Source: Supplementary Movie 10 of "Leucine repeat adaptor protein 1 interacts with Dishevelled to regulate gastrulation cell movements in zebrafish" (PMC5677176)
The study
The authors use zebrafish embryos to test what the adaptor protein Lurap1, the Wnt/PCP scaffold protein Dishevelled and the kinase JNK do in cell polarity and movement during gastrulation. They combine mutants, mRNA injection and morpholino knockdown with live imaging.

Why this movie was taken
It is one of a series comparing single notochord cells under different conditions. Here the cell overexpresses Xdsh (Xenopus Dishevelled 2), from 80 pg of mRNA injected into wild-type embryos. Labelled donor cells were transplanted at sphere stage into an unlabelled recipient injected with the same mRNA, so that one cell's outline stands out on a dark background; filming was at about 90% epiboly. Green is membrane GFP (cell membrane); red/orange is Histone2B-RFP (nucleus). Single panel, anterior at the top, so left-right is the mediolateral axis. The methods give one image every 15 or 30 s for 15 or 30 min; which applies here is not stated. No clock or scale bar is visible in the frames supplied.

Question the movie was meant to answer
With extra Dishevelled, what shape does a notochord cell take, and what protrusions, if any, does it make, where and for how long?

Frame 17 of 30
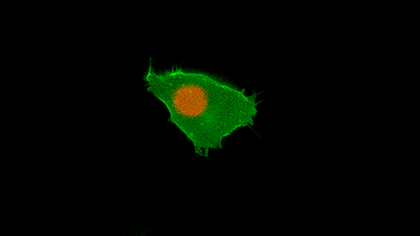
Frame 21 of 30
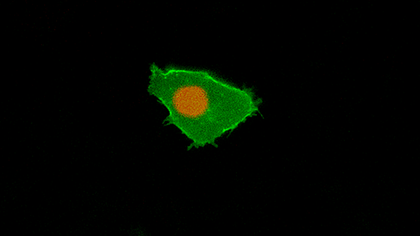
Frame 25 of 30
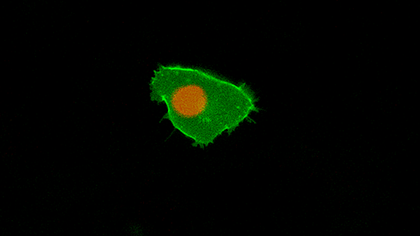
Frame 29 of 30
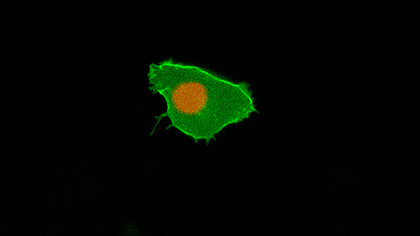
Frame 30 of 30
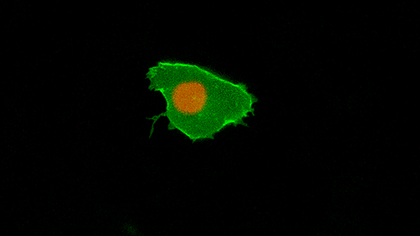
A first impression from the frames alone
The nearly protrusion-free anterior face advances away from the nucleus, while the active posterior side gains no lasting ground. Seen: by eye, the gap between nucleus and anterior membrane is about a third of a nuclear diameter through frames 11-17 and about half in frames 24-30. The gap behind the nucleus changes much less. The edge stays smooth and bright, with only brief fine spikes near its nuclear-end corner. The posterior corner makes a large lobe (frames 16-18) and loses it. Inference: the cell may be displacing anteriorly by pressure, cortical flow or traction outside this plane, so visible protrusions would be a poor guide to where the body goes. Stage drift alone cannot change a distance inside the cell. A changing optical section through a sloping anterior face could, and the haze along that face makes this a serious alternative.

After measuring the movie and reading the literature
Front-edge gap grew, perhaps mostly a section effect
In one fish notochord cell with extra Dishevelled, the bright front edge ends up about four pixels farther from the nucleus, but the faint outer limit of that sloping front moves only about one and a half, so most of the apparent advance may come from where the optical slice cuts the cell.

The decisive tests could not be run. There is one optical plane of one Xdsh cell, with no z-stack, force reporter or stationary landmark. The cause is therefore untested.

What is seen (1 of 1 Xdsh cell): the bright ridge of the anterior membrane moves from 25.8 to 30.0 px from the nuclear centre between frames 11-17 and 24-30, a gap of about 0.33 then 0.43 nuclear diameter. The face is nearly free of protrusions. The first reader's measurement holds.

How much of this is advance is doubtful. A haze borders that face. The ridge moved 4.2 px, but the outer limit of the haze only about 1.4 px from the nuclear centre; intermediate levels give intermediate values. The fall-off outside the membrane narrowed on the anterior face and its right shoulder, and the nuclear edge sharpened mainly on the same side. A sloped anterior side cut at a different level, or becoming steeper, would give this. I first also relied on a strong ridge-haze anticorrelation; a shuffle test shows it is no stronger than the shared term produces, so I withdraw it.

Some measurements oppose a purely optical account. The outer limit does follow the ridge in part (r=0.71 on frame differences). The posterior-left edge also gains about 3 px from the nucleus without any change of fall-off. The cell centroid moves about 3 px anteriorly relative to the nucleus, even with haze included. So the outline was partly reshaped around the nucleus.

The timing also matters. The ridge keeps a steady speed in the laboratory frame; the gap opens as the nucleus stalls in frames 17-23. The cell rounds slightly and turns about 4 degrees.

The contrast between quiet and active sides is mixed. The anterior-left and right sectors gain 7-10 px, the left loses 2-7 and the posterior-right 4-6. This fits a turning outline and neither proves nor disproves that protrusions are a poor guide to body movement.

In the other movies 0 of 6 measured cells show the full pattern: the gap falls in WT and Xdd1, rises slightly in two MZlurap1 cells, and is flat or falls in two Xdsh+dnJNK cells. These are different conditions, so repetition in Xdsh cells is untested.

The source figures showing this experiment, 4, 5 and S9, do not measure the gap; Fig. 8 scores centrioles in other conditions. The nearest opened paper, PMC2994655, links protrusion type to directed migration. Left as new is one small gap change. I favour a section or slope effect plus ordinary reshaping (about 55%); the reader's mechanism gets 10%.

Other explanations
Mutually exclusive with the best reading; sum 100%.
1. Pure optical-section change, cell unchanged: 15%. For: narrowing fall-off, sharper anterior nuclear edge. Against: offset change at all thresholds; posterior-left gain without width change; stable area.
2. Real reshaping or nuclear re-centring alone, with no optical part: 20%. For: nucleus stalls while the ridge keeps its speed; long axis turns about 4 deg and length/width falls 1.6 to 1.5. Against: outer limit gains only a third of the ridge shift.
3. The reader's mechanism, active advance of a protrusion-free face by pressure, cortical flow or out-of-plane traction: 10%. For: quiet face, anterior ridge motion, some outer-limit gain. Against: no acceleration of the ridge; other sectors change more. Mechanism untested. Tissue flow or drift is unsubtracted; nuclei in other movies drift in varied directions.
Segmentation error: negligible for the ridge shift, which is seen at several thresholds.

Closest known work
Nearest opened: PMC2994655 (passages), zebrafish prechordal progenitors; protrusion type mix affects directionality and net speed. Same: asks how visible protrusions relate to movement. Differs: prechordal plate, ERM loss, no Dishevelled, no nucleus-edge gap.
PMC7609436 (passages): prechordal plate migration influences notochord plate elongation and may exert force. Same: anterior displacement need not be cell-autonomous. Differs: tissue scale.
PMC5677176 (source, passages): same cell and protrusions, no gap measure.
Not opened, abstracts only: PMC4079688 (glioma nucleus and cell centroid can move independently); PMC5010735 (run/tumble and protrusion types).
Left as new: only a 3-4 px in-plane gap change in one cell, of undetermined cause. Searches were limited to titles and abstracts.

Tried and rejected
Ridge-versus-haze correlation as evidence: withdrawn, no stronger than the shuffled null. Differenced ridge versus fall-off width gives only r=-0.28; the undifferenced -0.85 may reflect a shared trend. Claim that protrusive corners gained most: narrowed, since the left side (255-300 deg) lost 2-7 px and anterior-left protrusion area fell from 58 to 28 px; rays near the cell tips are also very sensitive to rotation. Segmentation: nuclear growth would shrink the gap. Splicing: no repeats or jump in frame differences; small rise at frames 25-26 with raised red background. Bleaching: green rises. Lower-edge object as drift landmark: moves and brightens. Automatic ridge in Movie 8's upper cell, posterior side, jumped between membranes (28.5 to 15.6 px) and was not used. Movie 13 gap not measured. Nuclear red is clipped near 174, so focus cannot be read from red intensity.

